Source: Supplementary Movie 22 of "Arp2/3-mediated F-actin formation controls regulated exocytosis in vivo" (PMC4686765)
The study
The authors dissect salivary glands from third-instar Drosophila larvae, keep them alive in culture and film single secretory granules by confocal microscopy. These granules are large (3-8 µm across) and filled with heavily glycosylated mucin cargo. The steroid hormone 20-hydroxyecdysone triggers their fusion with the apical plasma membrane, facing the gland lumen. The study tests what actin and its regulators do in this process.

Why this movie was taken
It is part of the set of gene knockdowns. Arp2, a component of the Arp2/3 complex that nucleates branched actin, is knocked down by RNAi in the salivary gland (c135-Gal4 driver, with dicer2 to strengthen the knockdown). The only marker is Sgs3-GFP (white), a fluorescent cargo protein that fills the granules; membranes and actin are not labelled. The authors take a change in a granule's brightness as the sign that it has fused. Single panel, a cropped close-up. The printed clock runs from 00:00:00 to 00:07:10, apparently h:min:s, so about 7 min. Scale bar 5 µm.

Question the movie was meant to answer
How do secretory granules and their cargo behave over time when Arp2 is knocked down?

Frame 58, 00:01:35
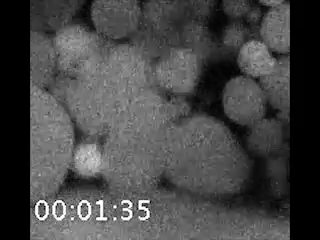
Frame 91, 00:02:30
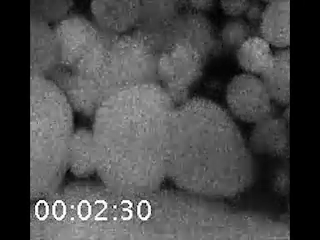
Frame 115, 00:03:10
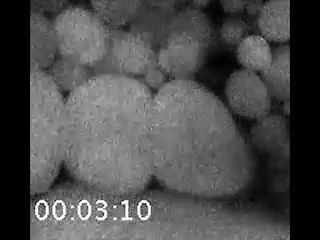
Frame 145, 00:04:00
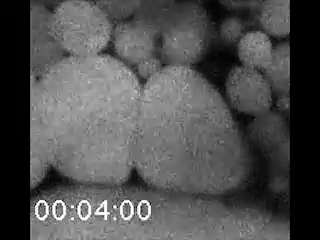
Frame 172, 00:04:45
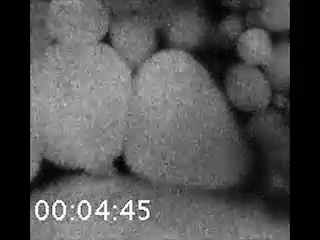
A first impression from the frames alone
Stepwise gain of size and Sgs3-GFP in an already fused granule, 10-20 s after the neighbouring compartment absorbed the very bright granule. Seen: at 02:50 the swollen granule is evenly dim. By 03:05 its end next to the central compartment is larger and brighter, while its far end changes little. The very bright granule's remnant had disappeared into the central compartment around 02:45. Known: open fluid entry alone should dilute Sgs3-GFP. Inference: the step could be cargo from an out-of-plane granule, a brief flicker-like opening from the central compartment, or a pressure pulse passed between touching compartments. The timing after the earlier absorption may be more than coincidence. One plane and one event cannot decide.

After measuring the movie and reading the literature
A stuck secretory granule suddenly gains bright cargo
In one fly salivary gland depleted of Arp2, one swollen granule that had already fused suddenly grew and brightened within about ten seconds, which suggests that concentrated cargo entered it from another compartment, though the source was not seen.

The source of the cargo cannot be identified from this movie, which has one plane, one marker and one event. What can be shown is the event itself.

The file holds 87 separate images, one every 5 s. Until 02:55 the swollen granule was enlarging at nearly steady brightness. By 03:00 its upper-left edge had jumped outward, and by 03:05 mean brightness in a fixed mask had risen from 92 to 102, where it broadly stayed. Neighbouring granules did not step. The gain was about 18 units at the corner touching the central compartment and about 7 at the far end. The reader was right about place and time, but the gain reaches the whole granule.

Growing and brightening together implies that cargo entered. A rough balance asks for material of about 130-148 units, more than any lumen patch measured (81-111). The same balance gives a donor of 8.6-11.9 um, larger than a normal granule, so it is either too high or points to a large fused compartment. The best reading is fusion with a compartment out of plane (about 40%). An opening from the central compartment follows (about 30%): it is bright enough, at 140, and its upper border shifts 8 px in the step, but it does not dim and keeps its width lower down. The small granule in the notch appears to be pushed aside, but its low brightness does not exclude it. A focus change is less likely because neighbours stay flat.

The Latrunculin movie, where the authors report compound fusion, shows a comparable signal with a visible donor. The donor brightens in one image from 120 to 160, the receiver rises by about 10, and the donor drains. There the receiver's rise fades; here it persists. A similar step was not established in the two related knockdown movies opened, Arp3 and WASp.

The proposed link with the earlier absorption is untested. The gap is 15-20 s from loss of the remnant, about 40 s from the start of absorption, and there is one pair.

The paper reports the enlargement but says compound fusion was not seen in these knockdowns. Figure 5b shows this granule at 150 and 225 s, bracketing the step, and the area plots stop at 90 s. The nearest independent work, PMC10501449, shows compound exocytosis in other knockdowns of this gland and repeated fusion of single vesicles when Arp2/3 is impaired. What is left as new is one measured step in one granule, which sits awkwardly with the source's statement without overturning it.

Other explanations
1) Opening from the central compartment: about 30%. For: gain is strongest at the shared border; its brightness (140) matches; the upper notch marking its right border jumped 8 px left in the step (168 to 160), so its upper part may have narrowed. Against: it did not dim; lower down both edges moved about 3 px left, so width there was unchanged. Summed signal over both compartments rose about 94,000 units against 7,000-22,000 per image just before, although this box also gains area as they expand. A loss of a few per cent would be missed.
2) Focus or shape change bringing a brighter lobe into view: about 14%. For: single plane, no z data, and growth was already fast one image earlier. Against: neighbours do not step; the far end brightens too.
3) Small granule seen in the notch: about 8%. For: its tail leaves the notch in the same image (-9.9 units). Its low brightness (97) does not exclude it, because the Latrunculin donor brightened on fusing. Against: it is small for the gain, and a small round granule appears up-left at once, so it was probably pushed aside.
4) Luminal backflow alone: about 5%. Lumen is 81-91 beside the granule and 109-111 further left. The latter exceeds the granule's final mean (102-105) but not its near end (127).
5) Pressure pulse or other: about 3%; a pulse cannot add GFP.
Link to the earlier absorption: untested. One pair; with about four large steps in 430 s, chance of such closeness is roughly 10% (inference).

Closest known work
PMC10501449 (opened, passages only) is the nearest independent paper: same gland and cargo marker. Arp2/3 loss gives stalled pores, kiss-and-run with repeated fusion of one vesicle, and full collapse; compound exocytosis onto an already fused vesicle is shown in SNX1, SNX6, CenB1A and Syndapin knockdowns and is rare in wild type. In the passages read it is not reported for Arp2/3 loss. PMC4686765 (opened, source): the same swelling, and compound fusion with Latrunculin and Cytochalasin, but stated as not seen in Arp2, Arp3 or WASp knockdown. PMC10038153 (opened, a search for 'compound' found nothing). PMC9813115 (search summary only): granules become acidic as they mature, a possible reason for brightening at fusion. Left as new: one timed, measured step of size and cargo in an already fused granule of an Arp2 knockdown.

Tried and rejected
Display or global brightness change: rejected, other objects stay flat. Repeated frames: the step survives in the 87 unique images. Central compartment dimming: not found; narrowing: not found lower down, possible at the upper notch. Excluding the notch granule by its brightness: withdrawn, because a donor can brighten on fusing; it stays unlikely on size and apparent displacement. Template matching to place the crop in movie 23 gave no unambiguous result. Not done: measured step test in several granules of the Arp3, WASp and untreated movies, and any clustering test.

